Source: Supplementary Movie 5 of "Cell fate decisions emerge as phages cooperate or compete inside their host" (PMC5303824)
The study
The authors infect E. coli with two differently coloured lambda phages and use fluorescent reporters to follow lytic (making phage and bursting the cell) or lysogenic (integrating into the host genome) development in single cells.

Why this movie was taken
It shows two example infections (rows a and b) of dam- (no DNA methylation) host cells expressing SeqA-mKO2, which binds methylated phage DNA and its first replicated copies as orange foci. Cells got mixed blue and green phages, one fully methylated, one unmethylated; the methylated one is green in a, blue in b. Columns: overlay with phase contrast; green lytic (gpD-mNeongreen); red lysogenic (mKate2, green phage); DNA/yellow lysogenic (mKO2, shown orange, shared by SeqA and the blue phage's lysogenic reporter); blue lytic (gpD-mTurquoise2). gpD, a capsid protein, also marks infecting particles. Agarose pad, 30 °C, a frame every 5 min, printed clock 2 to 237 min. Scale bar length not stated for this movie.

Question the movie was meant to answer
How do the lytic, lysogenic and DNA signals change over time in each infected cell, and what becomes of the cell?

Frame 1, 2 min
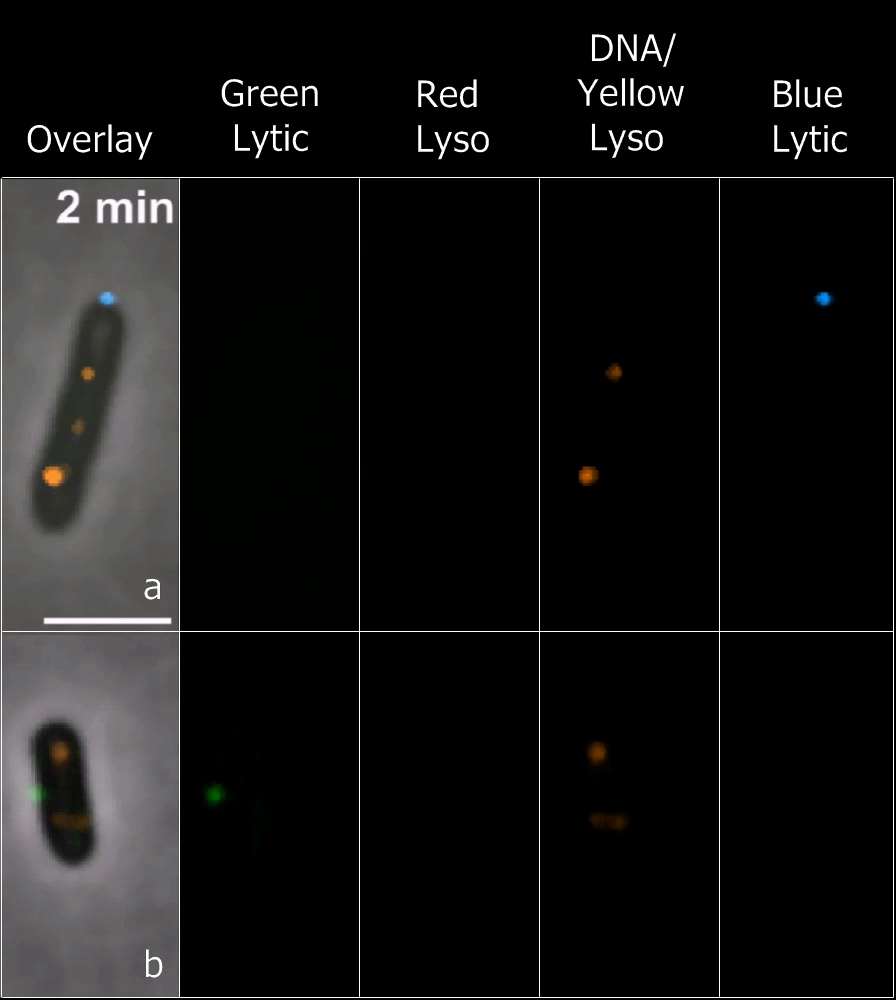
Each E. coli cell here has been infected by two versions of lambda phage, which must share one host while choosing between lysis and lysogeny. In lambda generally, injected DNA circularises and expresses early genes. CII then favours CI repressor and integration, while Q drives the late genes for capsids and lysis. Each phage reports its lytic choice through gpD made from its late genes, and its lysogenic choice through mKate2 or mKO2. Because the host lacks Dam, new DNA strands stay unmethylated. SeqA-mKO2 can therefore follow only the original methylated strands and the first copies carrying them, not the whole replicating pool.

Both cells are at the start of infection, with phage DNA inside but no developmental programme expressed. A gpD-mTurquoise2 particle sits at one pole of cell a, and a gpD-mNeongreen particle on the side of cell b; in each case this is the unmethylated phage. SeqA already forms discrete foci, two bright and one fainter in a, and one compact and one elongated in b, so methylated DNA has probably entered, although no capsid of that phage is visible. These foci could be separate infecting genomes or early copies. Neither cell shows diffuse gpD or mKate2, so no lytic or lysogenic commitment is detectable yet.

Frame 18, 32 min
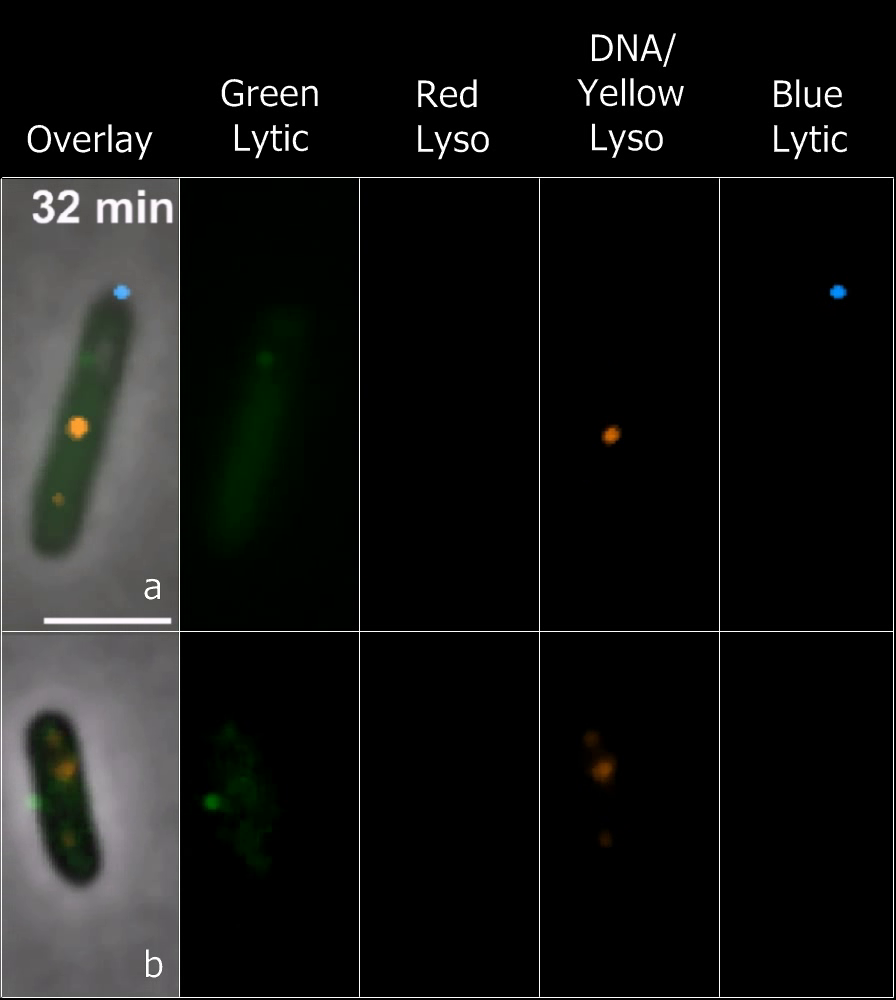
Lytic development has begun in cell a: its methylated phage is now making the late protein gpD-mNeongreen, which fills the cytoplasm faintly by about 22 min and strengthens steadily to 32 min. Late genes wait for Q to accumulate and antiterminate their promoter, which probably explains much of the lag. A faint gpD spot stands out at 32 min; it could be early capsid assembly or a particle not seen before. Cell b shows a weaker, patchy mNeongreen rise, possibly the same step in its unmethylated phage. No new mTurquoise2 is visible in either cell, but that fluorophore matures more slowly than mNeongreen, so the other phage may not be silent.

SeqA foci cluster, separate and relocate along both cells without a sustained rise in number. That suggests mobile phage DNA, and says little about replication because later copies go unmarked. Both hosts have lengthened slightly, so they are still growing, and mKate2 remains absent.

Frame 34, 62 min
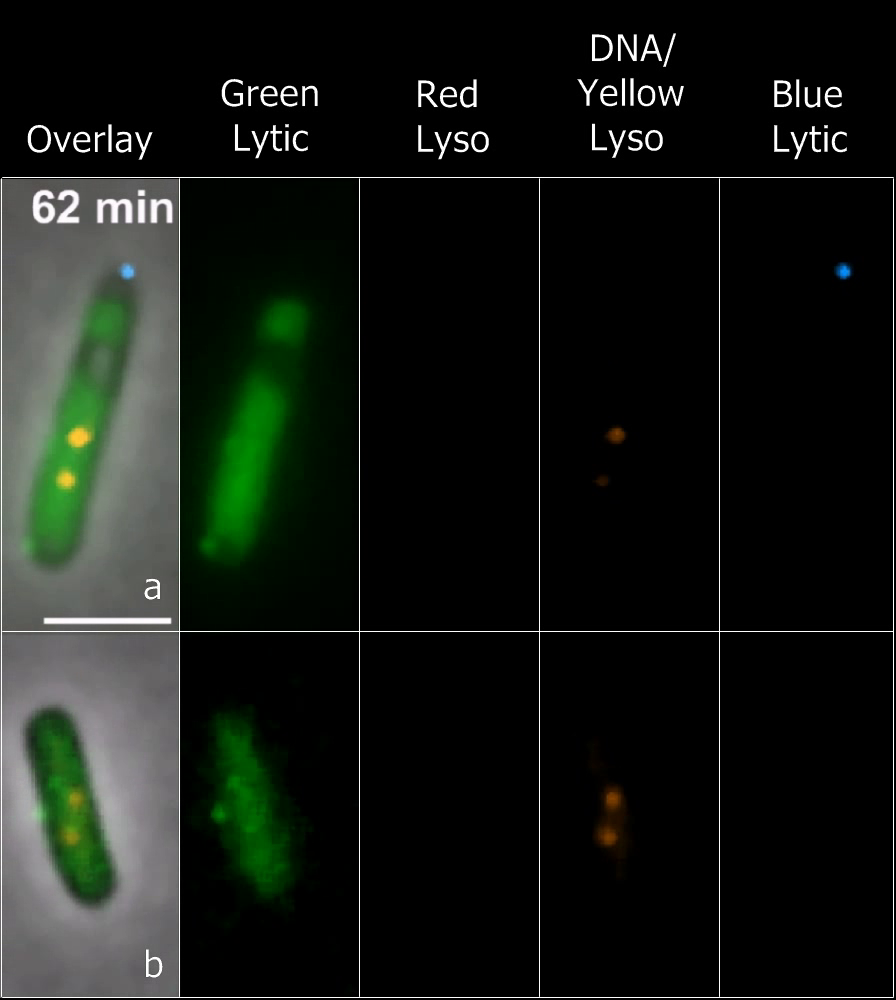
Both infections have moved further into late gene expression, and only one phage in each cell shows it. In cell a, gpD-mNeongreen from the methylated phage climbs in every frame, about fourfold since 32 min, as expected if Q keeps the late operon running and capsid protein accumulates. Cell b's unmethylated phage follows more weakly, and its grainy signal now fills most of the cell, which supports the tentative lytic reading at 32 min. mTurquoise2 shows no new synthesis in either cell; slow maturation explains this less easily as time passes. Neither lysogenic reporter rises, and both hosts still elongate without dividing.

In cell a, gpD is missing from a phase-light gap near one pole and from the tip beyond it. The gap was already there at 2 min, so it is not a response to late gene expression; the cytoplasm may have pulled back there, or an inclusion may exclude gpD. The gpD spot appears at different places, inside the cell, then near the tip, and now at the opposite pole's edge. A wandering particle and short-lived assembly sites both remain possible. SeqA foci still move without multiplying.

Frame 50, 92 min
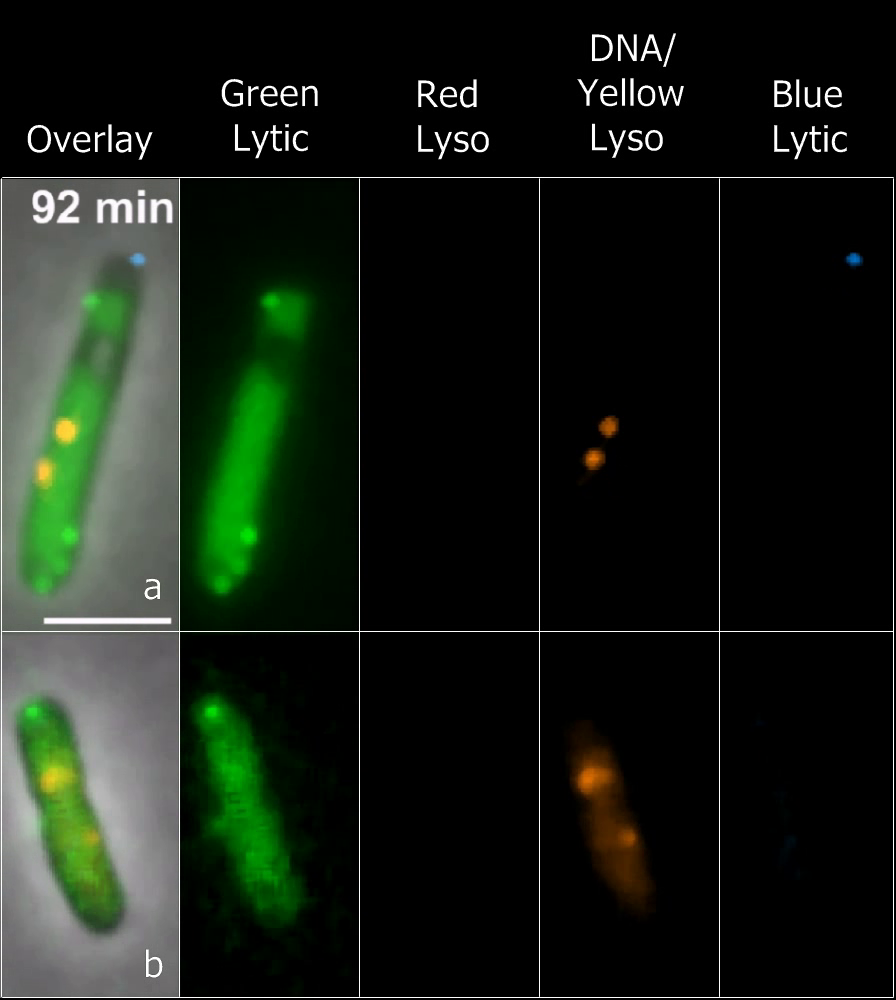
The two infections are now diverging. Cell a continues its late programme: while gpD-mNeongreen stays high throughout its cytoplasm, bright gpD foci appear near one pole from 72 min, join and separate, and another recurs beyond the phase-light gap from 67 min. Several foci forming after a build-up of diffuse gpD fit capsids assembling. In other lambda infections such foci are read as capsids forming at phage DNA clusters [PMC7393140], though gpD aggregates could look the same.

In cell b, mKO2 now spreads through the cytoplasm, rising from about 67 min, while SeqA foci persist. The methylated phage has probably switched on its lysogenic reporter, although unbound SeqA-mKO2 could contribute. Its shallow mid-cell constriction suggests division is starting, which fits a surviving host. The grainy mNeongreen signal remains weak, so I now doubt my lytic reading of cell b. A polar gpD-mNeongreen spot appears at 82 min, and a faint mTurquoise2 spot lies near it. The methylated phage may therefore also have made a trace of gpD, but the signal is close to the detection limit.

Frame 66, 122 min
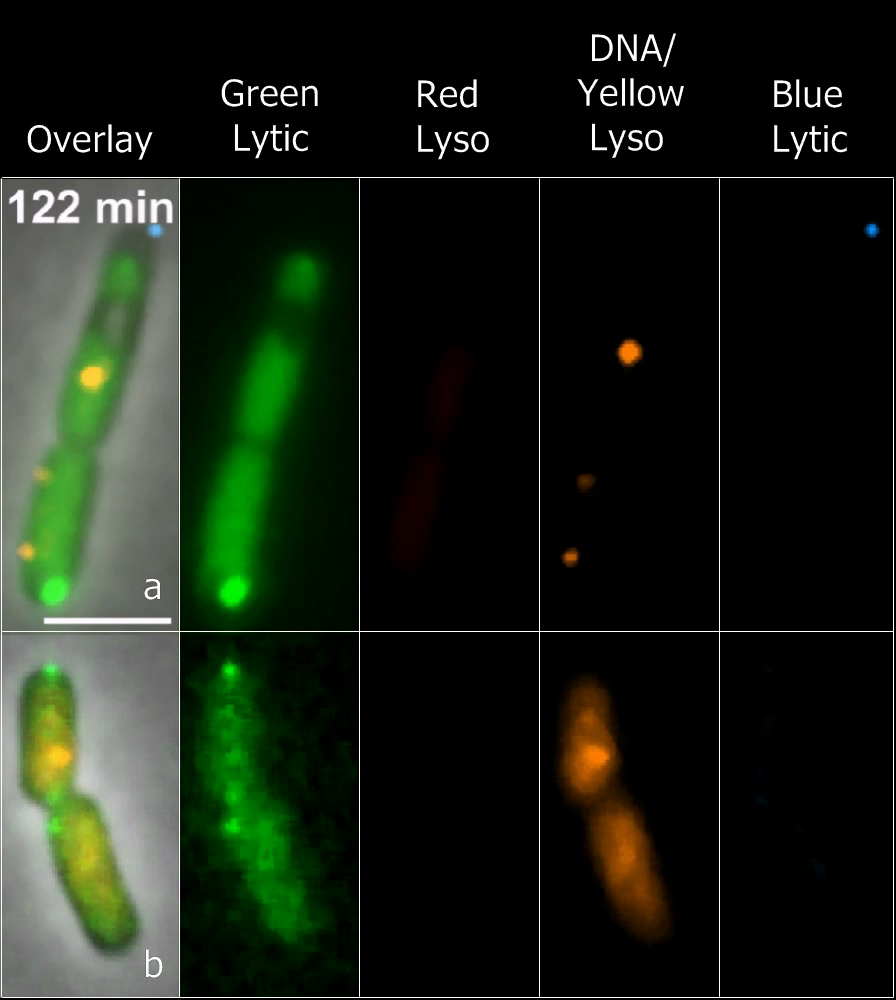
Cell a, which looked lytic, now shows signs of surviving. Its methylated phage gives a first faint mKate2 signal at 117 min in both halves, stronger at 122 min, while a mid-cell constriction, visible from about 107 min, deepens. In other lambda infections early Kil blocks host division [PMC7393140], so renewed constriction suggests the lytic programme is losing hold. Leakage from gpD-mNeongreen is unlikely, because gpD was just as bright earlier without any mKate2. Lysogenic expression has therefore probably begun after late genes were already active. The cell's total gpD stops rising at about 97 min, before mKate2 is visible. CI may already be restraining the late genes by then, since mKate2 needs time to mature. The gpD foci fuse into one large polar body by 112 min, which suits a polar aggregate at least as well as assembling capsids.

Cell b moves further toward lysogeny: mKO2 keeps rising in both halves, division is almost complete, and mNeongreen stays weak, patchy and nearly flat. That strengthens the lysogenic reading for its methylated phage. Three SeqA foci are visible in several of cell a's frames, no more than at 2 min; in cell b they increasingly blur into the diffuse mKO2.

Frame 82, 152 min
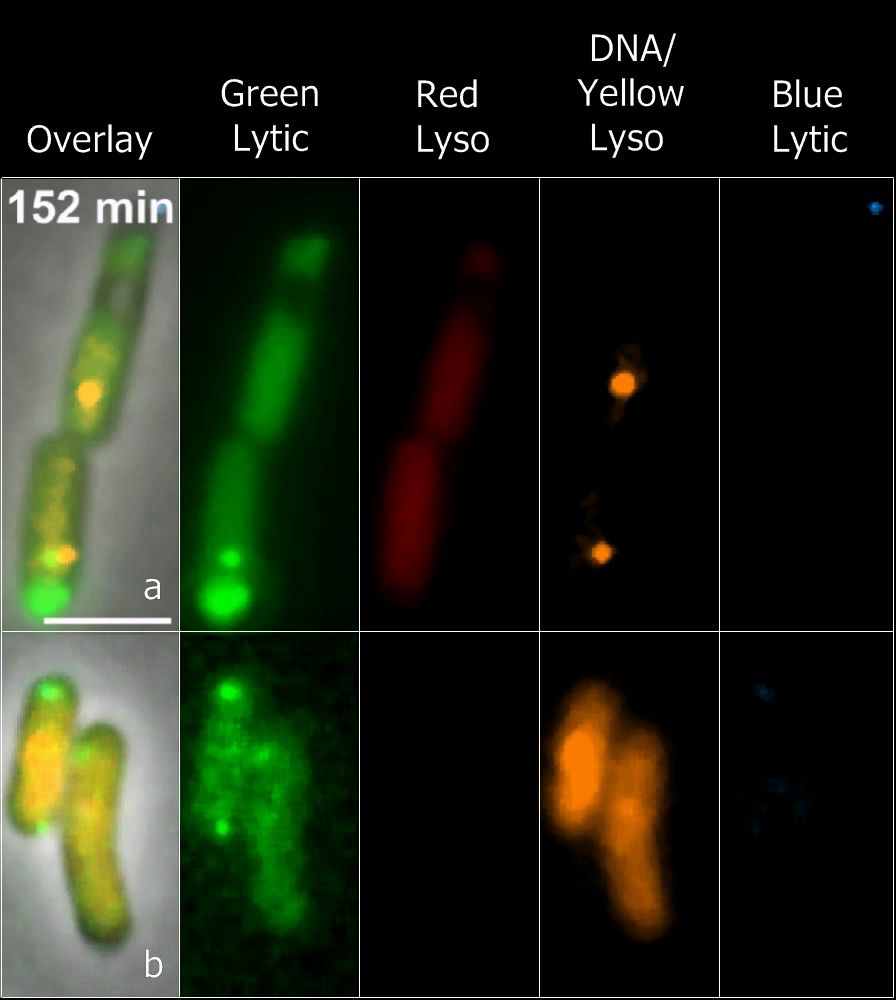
Both hosts now look like survivors carrying an active lysogenic programme. In cell a, the methylated phage's mKate2 has climbed in both halves, several-fold since 122 min, which confirms the faint start at 117 min. Diffuse gpD-mNeongreen meanwhile falls by about 30% in the half where gpD foci multiply at the pole from 127 min and then merge into a larger body, but by only about 12% in the other half. CI repression plus growth dilution would lower gpD in both halves, while capture by the foci probably drains this half further; whether they are capsids or aggregates remains open. mKate2 also reaches the tip beyond the phase-light gap by about 130 min, soon after it appears in the main cytoplasm. The tip probably still shares cytoplasm, favouring an inclusion over retraction. Faint mKO2 surrounds the SeqA focus in one half from about 132 min and appears in the other by 152 min. It could be unbound SeqA or the unmethylated phage's lysogenic reporter starting.

Cell b completes division by about 127 min, and its daughters slide alongside each other. mKO2 keeps rising, more in the shorter daughter, perhaps through unequal inheritance or expression, and increasingly masks SeqA foci. gpD stays weak apart from polar spots.

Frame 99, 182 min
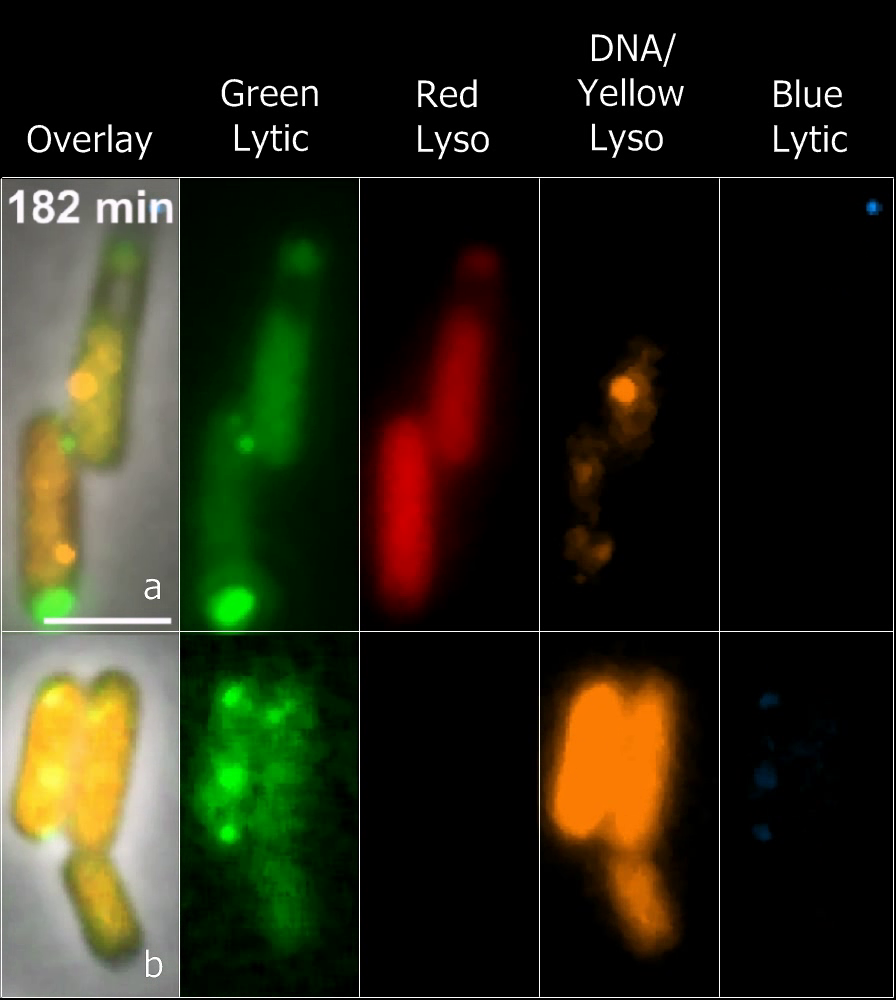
Both infections deepen their lysogenic programme, and their hosts keep dividing instead of lysing. In cell a, mKate2 climbs in every frame and cell separation finishes, so the daughters slide past each other. The daughter with more mKate2 has the lower diffuse gpD-mNeongreen. It loses about 30% of its diffuse gpD while elongating by roughly 14%, so dilution covers only about half of the fall, and capture by its persistent polar gpD body probably adds to it. By 182 min small gpD spots also appear around its new pole, where it parted from its sister, so gpD is collecting at both ends. Faint mKO2 spreads patchily through both daughters, making a late lysogenic response by the unmethylated phage plausible, but unbound SeqA or mKate2 spillover could mimic it. One SeqA focus stays bright; the other comes and goes, probably by moving through focus.

In cell b, the longer daughter divides again, leaving three cells. mKO2 becomes so strong in two that SeqA foci can no longer be read; the smallest is dimmer, suggesting unequal inheritance or expression. gpD spots in the shorter daughter still carry weak mTurquoise2 too, perhaps mixed gpD deposits, though autofluorescence is possible.

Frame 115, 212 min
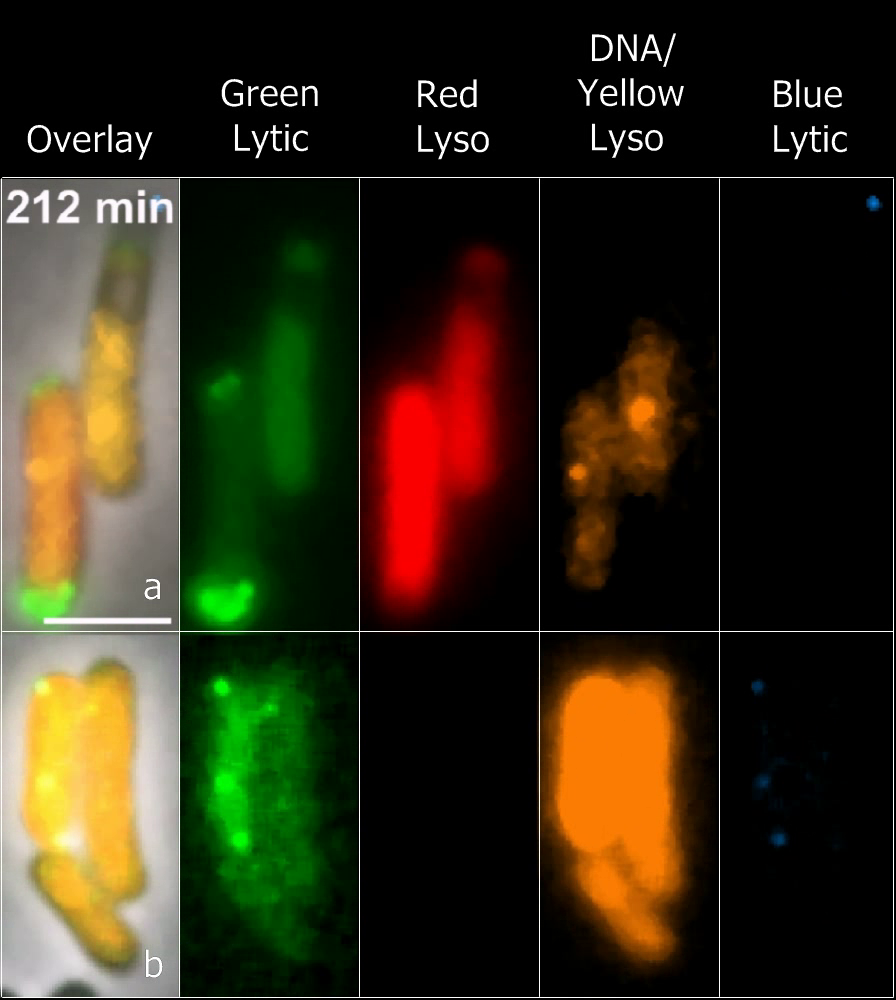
Both infections remain in the lysogenic programme, and all five cells are intact. In cell a, mKate2 climbs in both daughters, while diffuse gpD-mNeongreen fades in both. The daughter without a large polar body loses about 15 to 20%. The part of it that holds gpD has lengthened by a similar proportion, so CI shut-off plus dilution can account for that loss. The other daughter loses about 30% while elongating only about 12%, so its gpD deposits probably keep taking up free gpD. Its large body splits and rejoins at the old pole, and a smaller deposit persists at the new pole, as expected of lasting aggregates or capsid clusters.

Diffuse mKO2 also rises in both daughters and is stronger in the one with less mKate2, so the spillover I raised earlier now looks unlikely. The unmethylated phage has probably turned on its lysogenic reporter too, although unbound SeqA remains possible. Each daughter shows one main SeqA focus, as if each inherited a methylated strand. These foci shift far along the cells between frames, which may mean that DNA is not integrated.

In cell b, mKO2 brightens in the smallest cell, suggesting ongoing expression rather than inheritance alone. The recurring mTurquoise2 spots still coincide with gpD-mNeongreen deposits.

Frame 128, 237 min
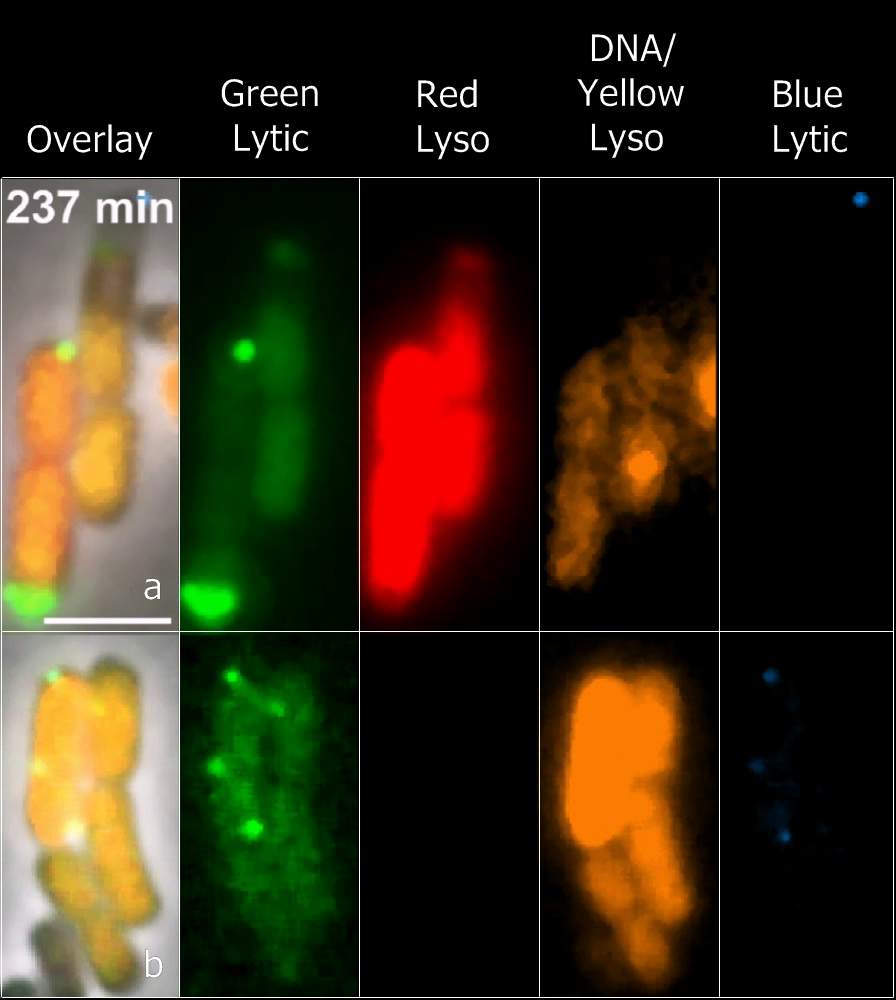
Neither host lyses by the end of the movie. In cell a, both daughters divide again: the one with more diffuse gpD pinches at mid-cell by about 217 min and nears separation, and its sister follows by about 227 min. mKate2 keeps rising in both while diffuse gpD-mNeongreen fades, consistent with CI holding late genes off during growth. The sister's gpD deposits remain at opposite poles, the smaller one rounding into a compact spot by 227 min.

One bright SeqA focus stays in just one half of the dividing daughter. This is expected if the DNA is copied but its methylation is not renewed in dam- cells, so each original strand marks only one copy. The sister's focus lies near a pole at 217 to 222 min, then no longer stands out from 227 min, probably because it left focus, SeqA was released or diffuse mKO2 hides it. Diffuse mKO2 persists, although glare from a bright neighbour now makes it harder to judge.

In cell b, the longer daughter's constricting descendant becomes two cells, and the smallest cell is probably constricting. mKO2 stays strongest in the undivided shorter daughter and eases in the dividing cells, suggesting dilution. The shorter daughter's diffuse mNeongreen drops by almost half, while its gpD spots persist. Overall, late gene expression in cell a did not commit it to death.

